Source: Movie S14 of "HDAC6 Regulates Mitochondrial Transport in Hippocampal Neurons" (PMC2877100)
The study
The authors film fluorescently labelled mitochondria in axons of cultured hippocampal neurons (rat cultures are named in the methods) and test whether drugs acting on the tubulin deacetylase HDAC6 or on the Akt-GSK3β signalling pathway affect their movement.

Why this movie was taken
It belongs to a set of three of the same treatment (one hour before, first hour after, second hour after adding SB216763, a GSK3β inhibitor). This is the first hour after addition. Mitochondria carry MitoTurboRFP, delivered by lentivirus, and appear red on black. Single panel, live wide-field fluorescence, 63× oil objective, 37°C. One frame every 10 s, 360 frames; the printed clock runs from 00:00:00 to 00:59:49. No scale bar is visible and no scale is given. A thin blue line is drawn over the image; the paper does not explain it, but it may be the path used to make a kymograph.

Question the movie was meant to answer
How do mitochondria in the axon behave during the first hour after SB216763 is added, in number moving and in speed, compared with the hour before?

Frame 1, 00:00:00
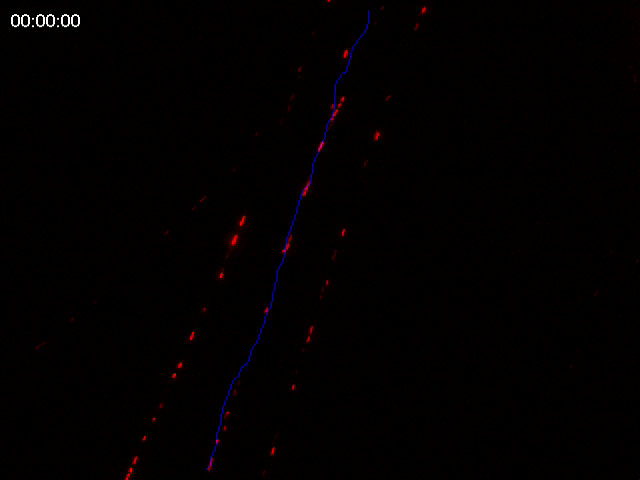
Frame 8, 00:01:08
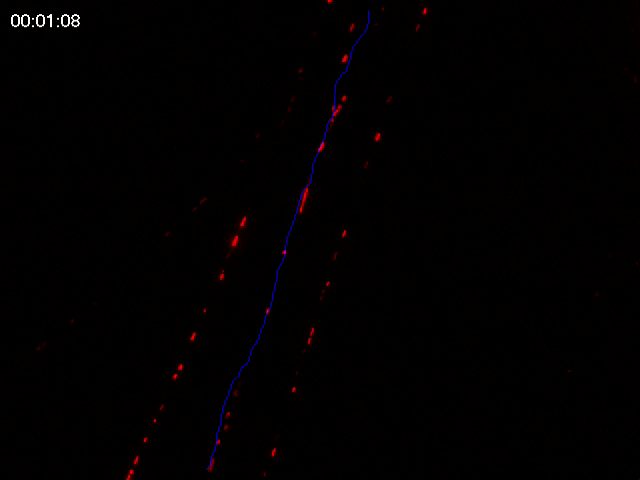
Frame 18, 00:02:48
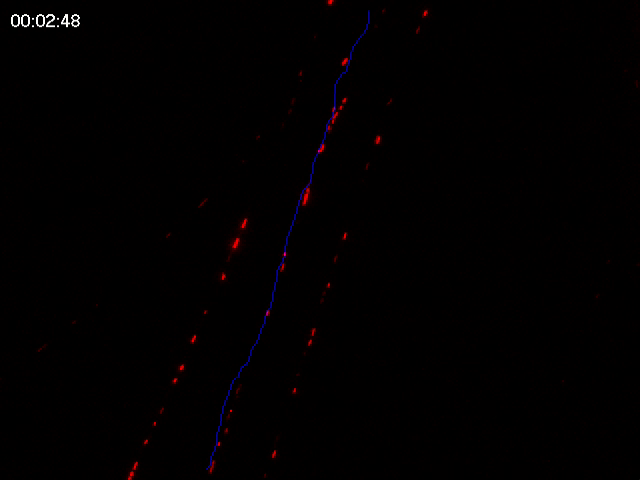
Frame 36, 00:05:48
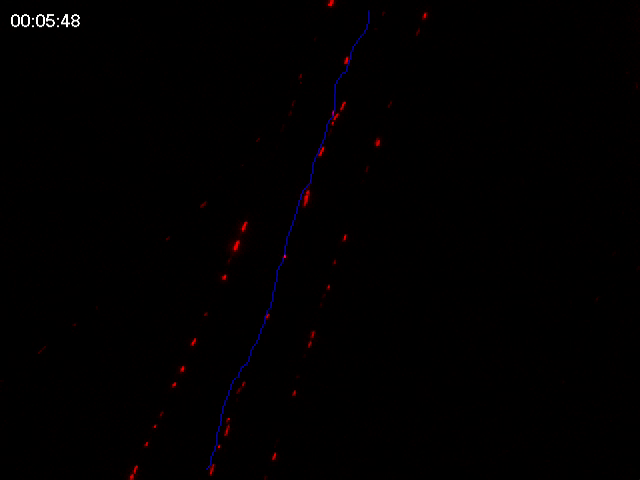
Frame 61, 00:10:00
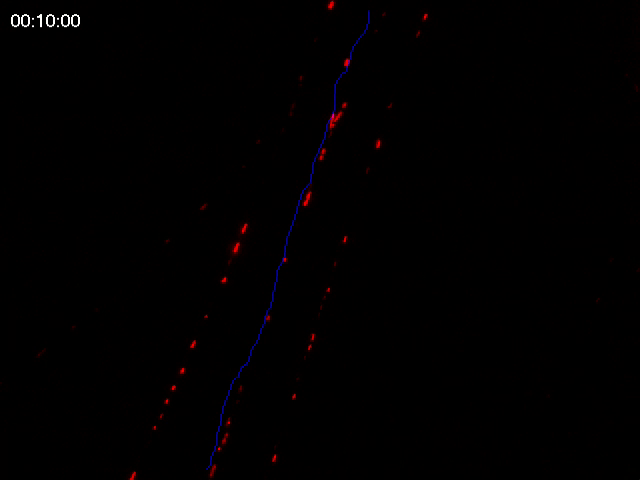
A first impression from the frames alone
The first-hour and 'before' films may have exchanged labels. Seen when the companion films were compared in my notes: as this hour proceeds, the docked pattern grows more like the start of the film labelled 'before', and the end of that film almost matches the start of the 'second hour'. Docked mitochondria change slowly and act as a natural time stamp, so this film was probably recorded before the one labelled 'before' (inference). If so, the sign of any apparent drug effect reverses, and this hour may be the true baseline. The companion films are not in the sheets shown here, so this rests on the earlier comparison.

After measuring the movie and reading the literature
Before-drug and first-hour movie files are swapped
In one of the paper's movie sets, parked mitochondria and the paper's own printed kymographs both show that the film labelled 'first hour after SB216763' was recorded before the one labelled 'before', so the two supplementary files carry each other's labels while the printed figure has the right order.

No raw acquisition times are available, so the order of these films must be read from the cells. Most axonal mitochondria sit still for tens of minutes before moving or being replaced, so the parked pattern is a slow natural clock.

In this one three-film set, the last frame of S14 (filed as 'first hour') resembles the first frame of S13 (filed as 'before') with a correlation of 0.72, and the end of S13 resembles the start of S15 ('second hour') at 0.91. The published junctions score 0.44 and 0.46. Of six possible orders S14-S13-S15 is best and the published one fifth; 3 of 3 axons agree separately, though the right axon separates least. Within a film similarity is about 0.88 after 4 minutes and 0.7 after half an hour, so S13 and S15 are nearly continuous, while a gap or refocus lies between S14 and S13. The decay is not perfectly smooth: S14's end matches S15 frame 61 better than frame 1.

The paper supplies an independent test. I digitised the tracks in Fig. 3B and looked for them in each film. The 'Before' panel fits S14 at 3.09, against at most 1.16 for any other film or control; '1st hr' fits S13 best (1.41), though that score cannot tell direction in time; '2nd hr' is only weakly tied to S15. The captions say S13 is 'before' and S14 'first hour'. So the figure is in the right order and two files carry each other's labels. How this happened is untested. The published effect does not flip sign through this; only a reader of the files as labelled is misled.

A second filing fault: the LiCl 'before' and 'first hour' files are identical in 360 of 360 frames. The shared film resembles the 'Before LiCl' panel by eye, so the first-hour film is probably missing.

One side result is narrower. In S14 the axon slides 16 px off the fixed kymograph line. In two stretches of one axon, 21 and 20 organelle visits along the axon become 1 and 6 on the printed line; a broader line keeps 26 and 24. Some of the quiet look of the 'Before' panel is therefore drift. Whether movement rises after the drug is undecided here: corrected visits overlap between films, while a cruder transit search was too noisy to use. This cannot overturn the paper's n=5 counts.

No correction was found in PubMed Central. This is a data-curation error that matters for reuse, and not new biology.

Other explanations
1. Published file order is right and the likeness is chance: about 1%. Junctions 0.435 and 0.455 against 0.719 and 0.905; contradicts Fig. 3B.
2. Fig. 3B is wrong and the files are right: about 1%. The parked pattern independently agrees with the figure.
3. Whole set time-reversed: under 1%. The printed clocks run forward and only forward-joined ends chain. The figure test for '1st hr' cannot exclude reversal (1.44 against 1.41), but 'Before' does (0.49 reversed against 3.09).
4. Registration or drift artefact: under 1%. Drift within a film is at most 16 px; floors 0.07-0.29.
5. Stronger claim, that the paper's published effect flips sign: not supported. The figure uses S14 as 'Before'; only a reader of the files as labelled is misled. Whether the Fig. 3C-F counts used the right labels is untested.

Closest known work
PMC2877100 (source, opened): Fig. 3B silently holds the right order. New here: the captions contradict it, shown from the pixels, and S10 is identical to S11.
PMC4941872 (opened in passages): survey of 20,621 papers, 3.8% with duplicated images; its simple-duplication class is judged most likely honest error. Same kind of fault as S10=S11; it screened images in figures, and no mention of swapped movie labels was found.
PMC3425572 (opened in passages): HDAC6 inhibition restores mitochondrial transport; cites the source paper for HDAC6 as a GSK3beta substrate; nothing seen on these movies.
No correction notice for the source was found in two searches; PubMed Central only, the journal's own page was not reachable.

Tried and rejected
Line-sum counting of full transits: shuffled controls nearly as high as, or higher than, the data at low thresholds because docked mitochondria jitter (at threshold 6, S14 27 down and 28 up against 14-22 shuffled; S13 19 and 11 against 6-10; S15 20 and 27 against 7-10); not used. Background brightness as a clock: scaling differs per film. Drift continuity: S14 moves 16 px and slows, S13 3 px and S15 7 px the other way; not decisive. LiCl set as a full positive control: impossible, S10 equals S11. First registration call failed on a software argument. Kymograph along a drawn line in S11/S12 failed, no line exists.

